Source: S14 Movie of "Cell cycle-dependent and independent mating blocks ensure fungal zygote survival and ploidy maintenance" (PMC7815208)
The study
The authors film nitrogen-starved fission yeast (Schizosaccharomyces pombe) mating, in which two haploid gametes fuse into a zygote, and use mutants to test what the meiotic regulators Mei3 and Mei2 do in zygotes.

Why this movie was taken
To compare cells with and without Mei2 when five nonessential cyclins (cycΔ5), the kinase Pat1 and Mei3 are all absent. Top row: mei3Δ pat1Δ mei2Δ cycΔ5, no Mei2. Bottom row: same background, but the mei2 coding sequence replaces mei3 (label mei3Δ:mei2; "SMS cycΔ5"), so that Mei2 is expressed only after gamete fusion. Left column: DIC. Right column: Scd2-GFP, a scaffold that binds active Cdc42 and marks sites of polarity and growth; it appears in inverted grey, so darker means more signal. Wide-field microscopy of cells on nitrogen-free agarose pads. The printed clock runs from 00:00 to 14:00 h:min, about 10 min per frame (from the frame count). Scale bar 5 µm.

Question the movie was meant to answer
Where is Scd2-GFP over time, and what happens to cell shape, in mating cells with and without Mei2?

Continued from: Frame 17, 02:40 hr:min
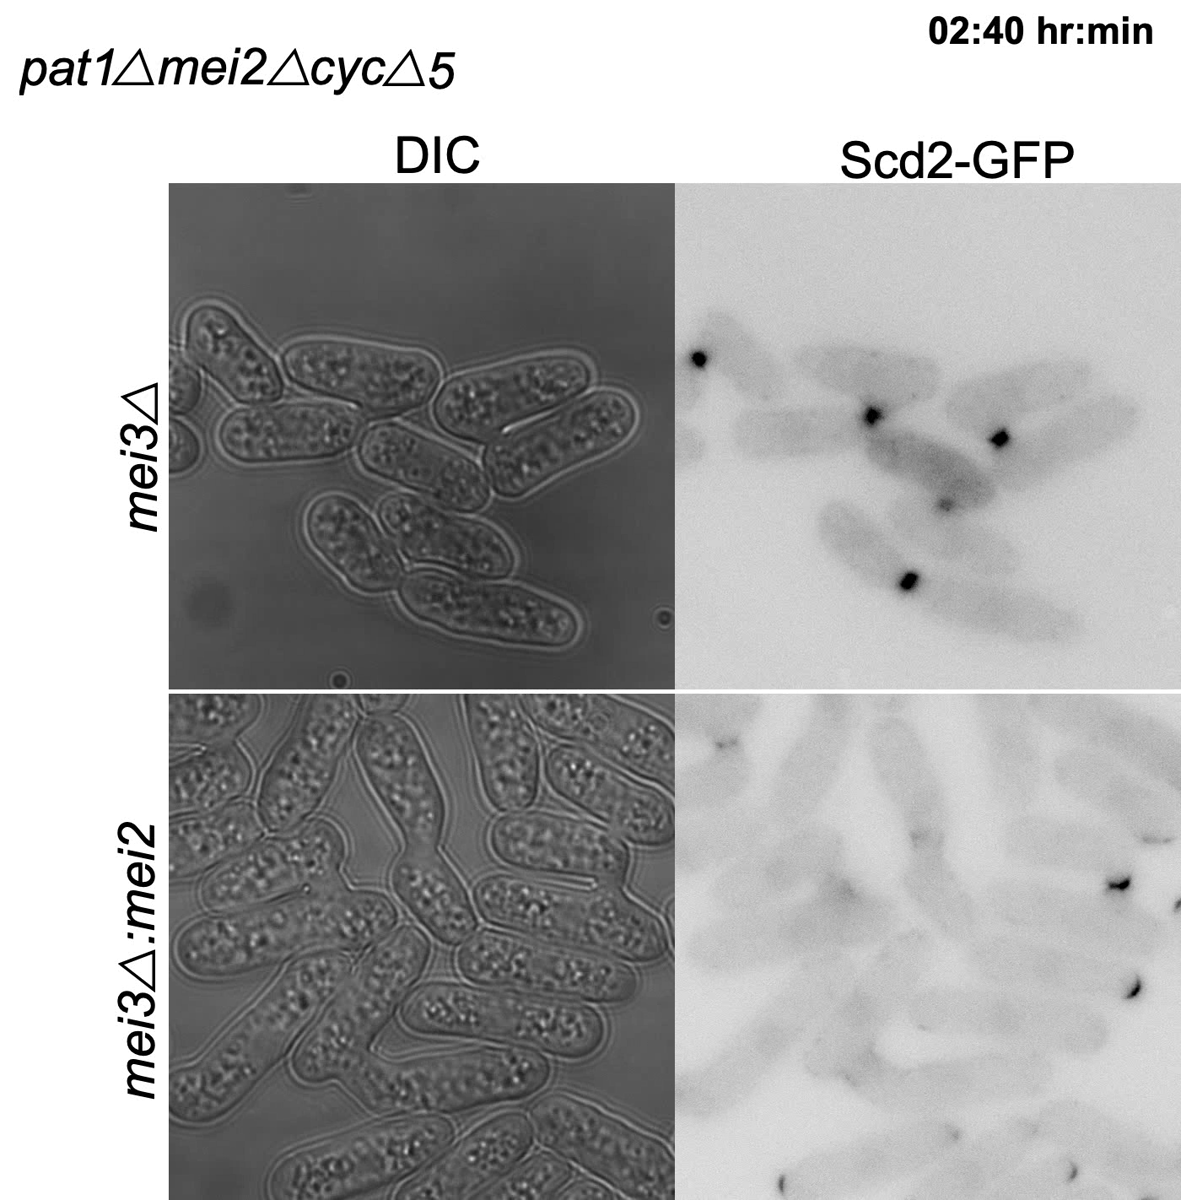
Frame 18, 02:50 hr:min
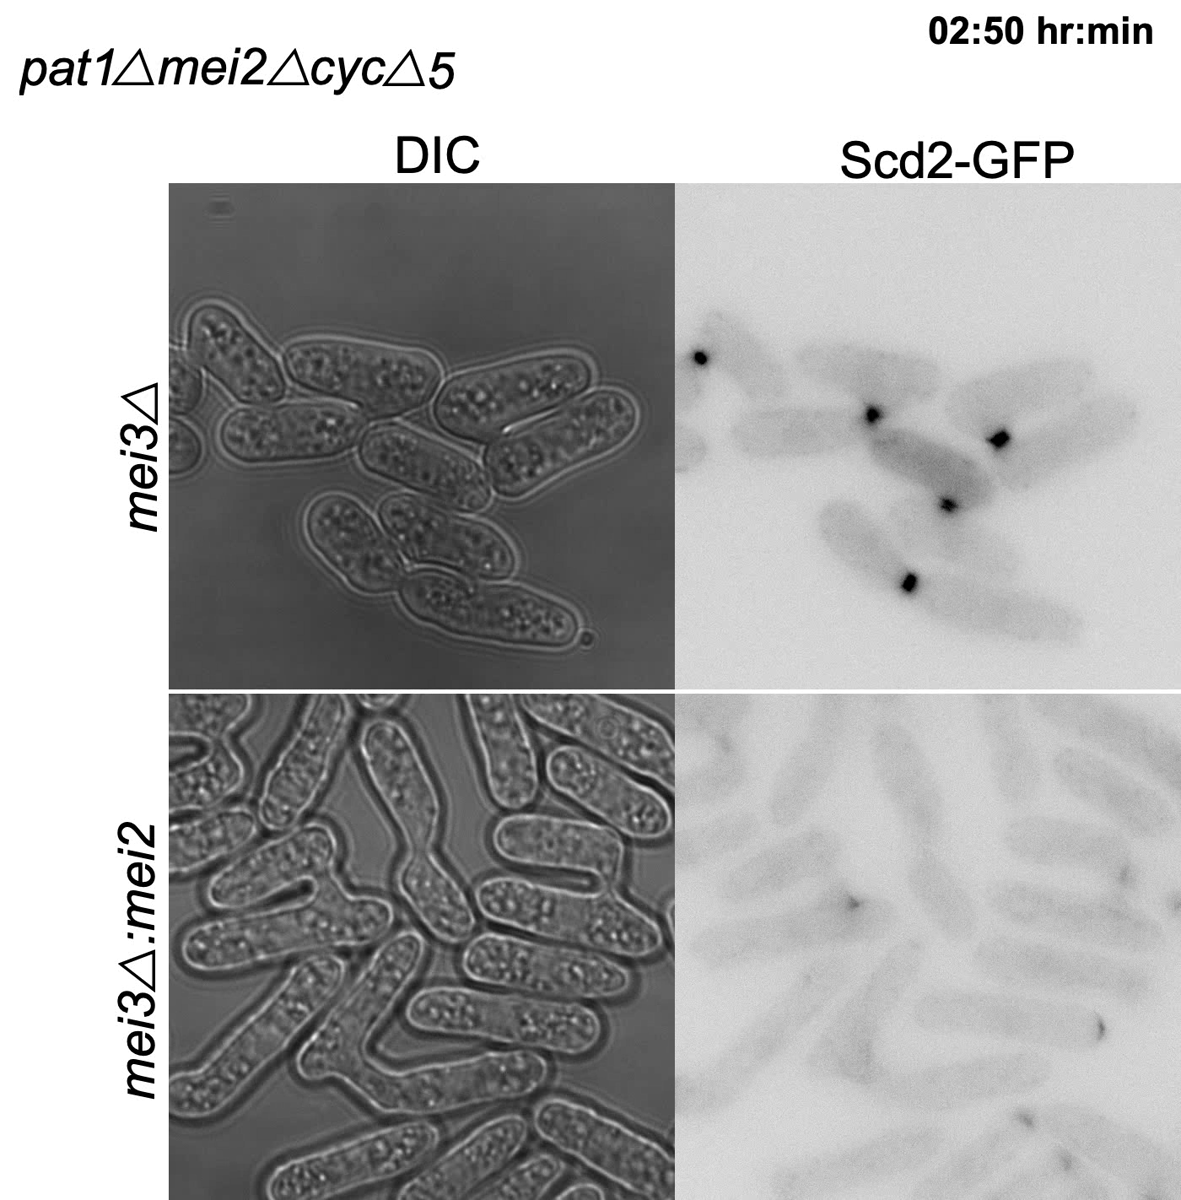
The last mei2Δ gamete pair has now probably committed. Its weak contact patch becomes a compact, strong dot beside the cell with more cytoplasmic signal, while the other four foci barely change. This suggests that both partners' Cdc42 zones have locked together under mutual pheromone signalling, and it strengthens the view that the three-cell focus belongs to the other two cells. The extra cytoplasmic signal remains unshared, so this pair has not fused.

In the Mei2-replacement strain, a fifth pair has probably fused: its strong focus collapses to a faint trace at a neck that now looks continuous. The slender-necked zygote also loses its residual signal. Focus changed in this row, so the timing needs confirmation. A small spot at another zygote's neck may be remnant rather than renewed polarity, and no zygote has a new polar patch.

One gamete loses its tip crescent as its neighbour gains one, consistent with continued partner searching. Without a mei2Δ zygote, the zygotes' quiet still cannot be assigned to Mei2.

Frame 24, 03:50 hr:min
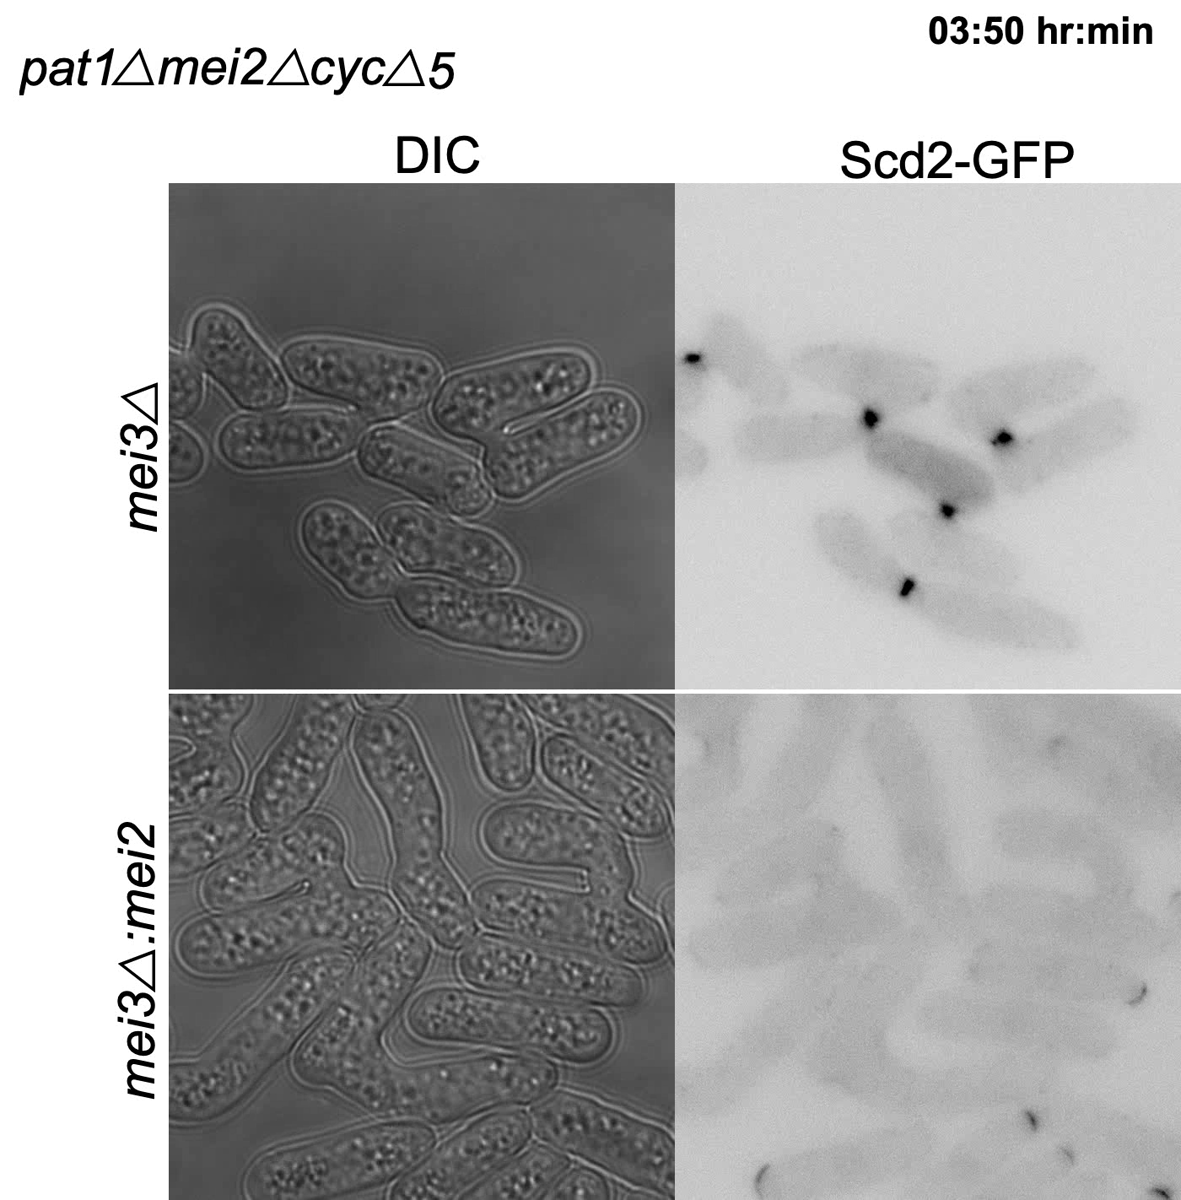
The candidate zygotes in the Mei2-replacement strain stay quiet through this hour. The last weak neck signals fade by 03:00, and no new polar patch forms; the elbow-shaped zygote has now gone about 1 h 50 min without one. This supports fusion of the fourth and fifth pairs, and the small neck spot was probably a remnant. The slender-necked zygote's waist looks broader, suggesting neck expansion, though defocus exaggerates its width.

Unmated neighbours still search for partners. One rod loses its tip crescent by 03:00, then shows weak patches at both ends around 03:30 before losing them; the rod beside it builds a strong tip crescent from 03:20 that weakens by 03:50. The lost zygotic polarity is therefore not a field-wide failure to recruit Scd2.

In the mei2Δ strain, the same five contacts remain polarized, and most of their dimming is defocus. The exception is the field-edge pair: its two parallel stripes weaken by 03:40, and at 03:50 a single flattened spot sits toward one partner, so its zone may be reorganizing or the pair fusing. The extra cytoplasmic signal elsewhere stays unshared, so that pair remains unfused. Mei2's role in zygotic quiet is still untested.

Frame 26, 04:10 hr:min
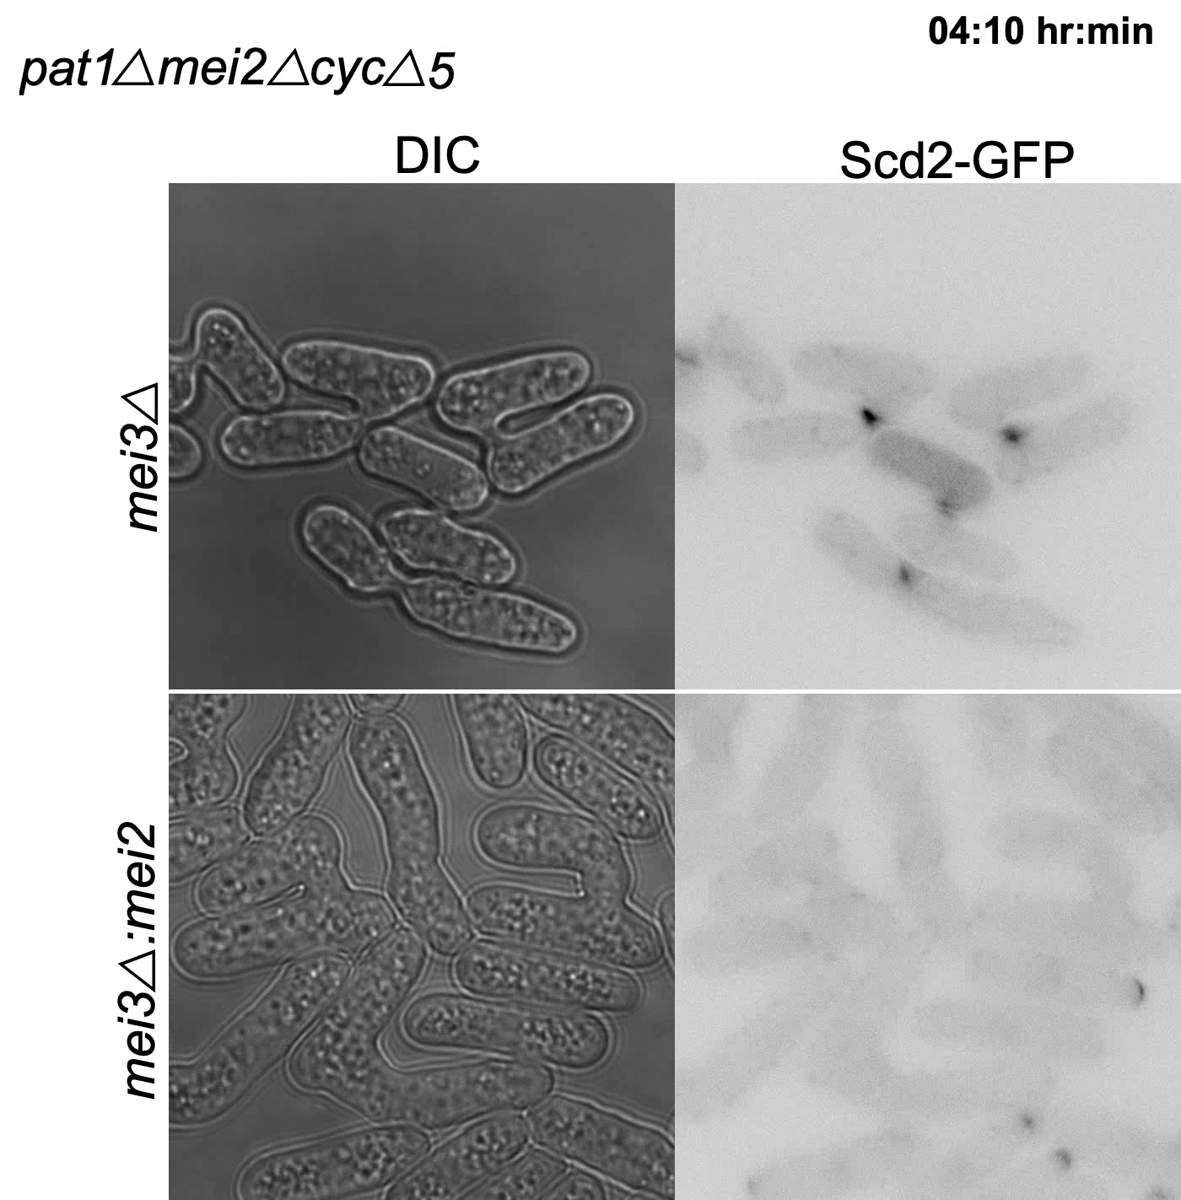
Two mei2Δ pairs may now have fused without losing their polarity. In the right-hand pair, the paired stripes across the contact give way to one dot from 04:00, just under 1 µm off the old contact toward the open side of the neck, and the outlines run together there. In the field-edge pair, the stripes are also gone and one patch lies along one partner's side of the neck. If these are zygotes, Scd2 stayed at the neck instead of dispersing, as might be expected without Mei2, but no cytoplasmic mixing confirms fusion. The upper-left contact keeps its strong focus, while the end-to-end and last-formed contacts look weaker, partly through a focus shift. The gamete with more cytoplasmic signal has not shared it, so that pair remains unfused.

Unmated gametes in the Mei2-replacement strain keep searching while their zygotic neighbours stay quiet. One rod rebuilds its weakened tip crescent by 04:10, and its neighbour raises weak patches at both ends at 04:00 and loses them within 10 min. This turnover probably reflects Cdc42 zones that collapse unless a partner's pheromone stabilizes them. The zygotes form no new patch, the elbow-shaped one now for over two hours.

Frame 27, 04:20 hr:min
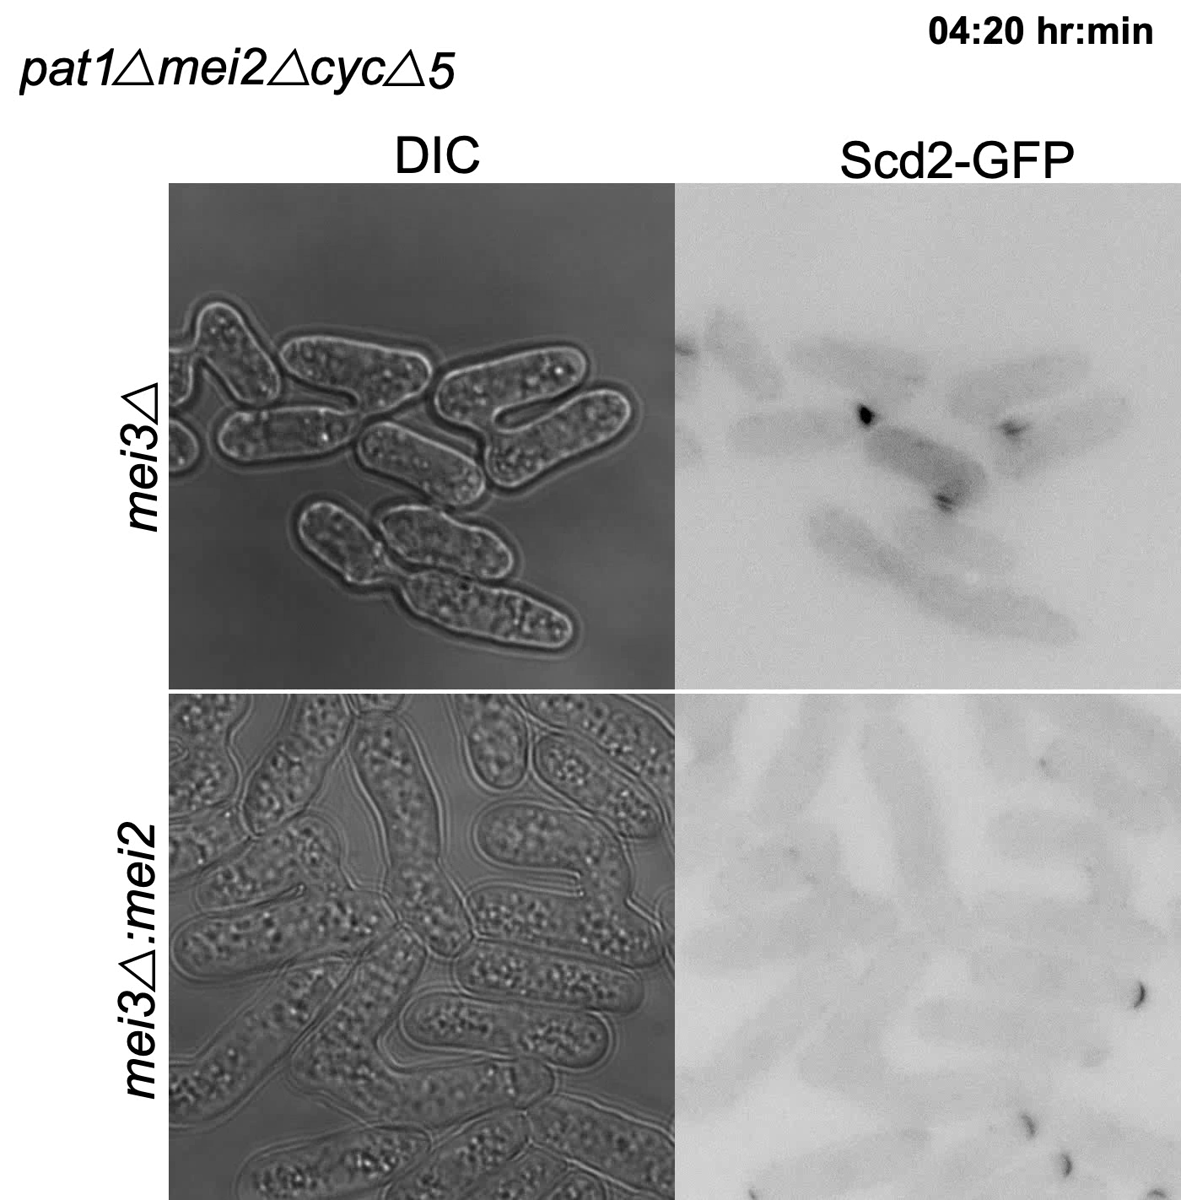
A further mei2Δ pair has probably fused. The end-to-end pair at the bottom of the cluster had a distinct Scd2 focus at its contact at 04:10, and by 04:20 it is gone, leaving even, faint signal running through the neck. Upper-left and last-formed contacts keep their foci in the same frame, so a focus shift alone does not explain the loss. The neck still looks pinched in DIC, so fusion needs confirmation. If it holds, losing the fusion focus does not require Mei2; whether Scd2 now returns to this pair's cortex will show what Mei2 adds. The right-hand and field-edge pairs, possibly fused already, keep weaker, blurred foci at their necks instead. The gamete with more cytoplasmic signal still has not shared it, so that pair remains unfused.

In the Mei2-replacement strain, unmated cells keep or sharpen their tip crescents, helped by better focus, and the rod beside the strongest one regains a faint end patch. The zygotes remain without a clear patch.

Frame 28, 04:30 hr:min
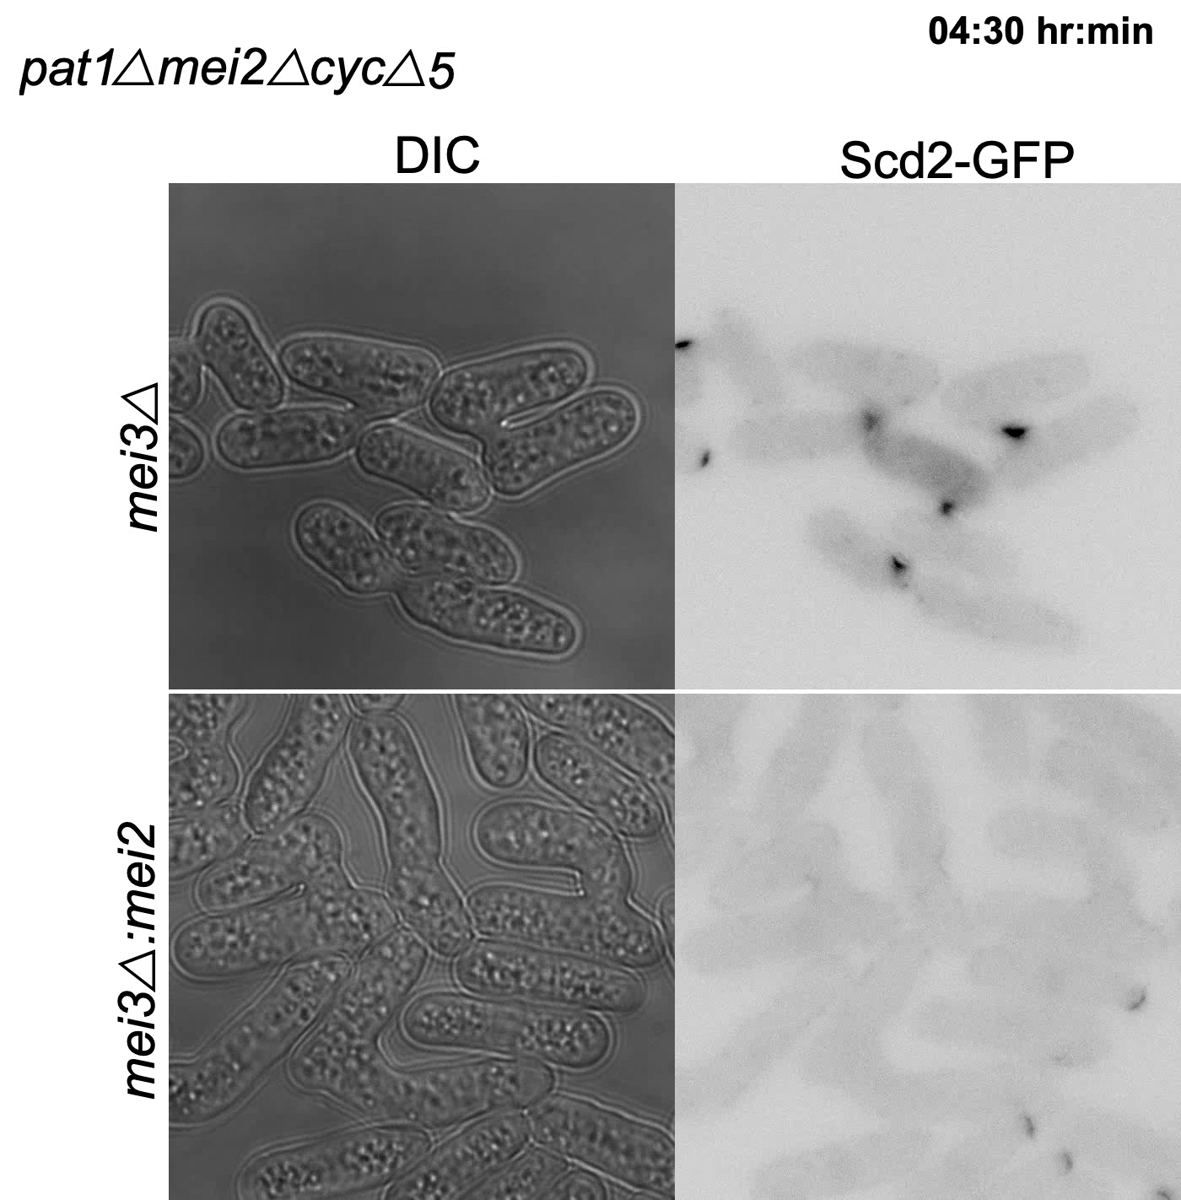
In the mei2Δ strain, Scd2 is back at the end-to-end pair only 10 min after its contact focus vanished, but in a new place. A compact focus now sits nearly 1 µm from the old contact, beside the neck on the left partner's side, where a third cell abuts. With the neck's continuous signal at 04:20, this favours a fused pair whose polarity has reassembled toward a possible new partner, the behaviour Mei2 would be expected to block. The focal plane also changed and the neck is still pinched, so an unfused pair whose focus wandered is not excluded; growth from this site would support repolarization.

The three-cell focus becomes weak and diffuse, although it was compact in a similar plane at 03:50, perhaps because the upper-left pair is fusing or its zone is moving. The right-hand focus is strong again on the open side of that pair's neck, and the field-edge pair's patch lies on the outer side of its bend. The gamete with more cytoplasmic signal remains unmixed, so still unfused.

In the Mei2-replacement strain, unmated cells' crescents weaken, while zygotes show no clear new patch.

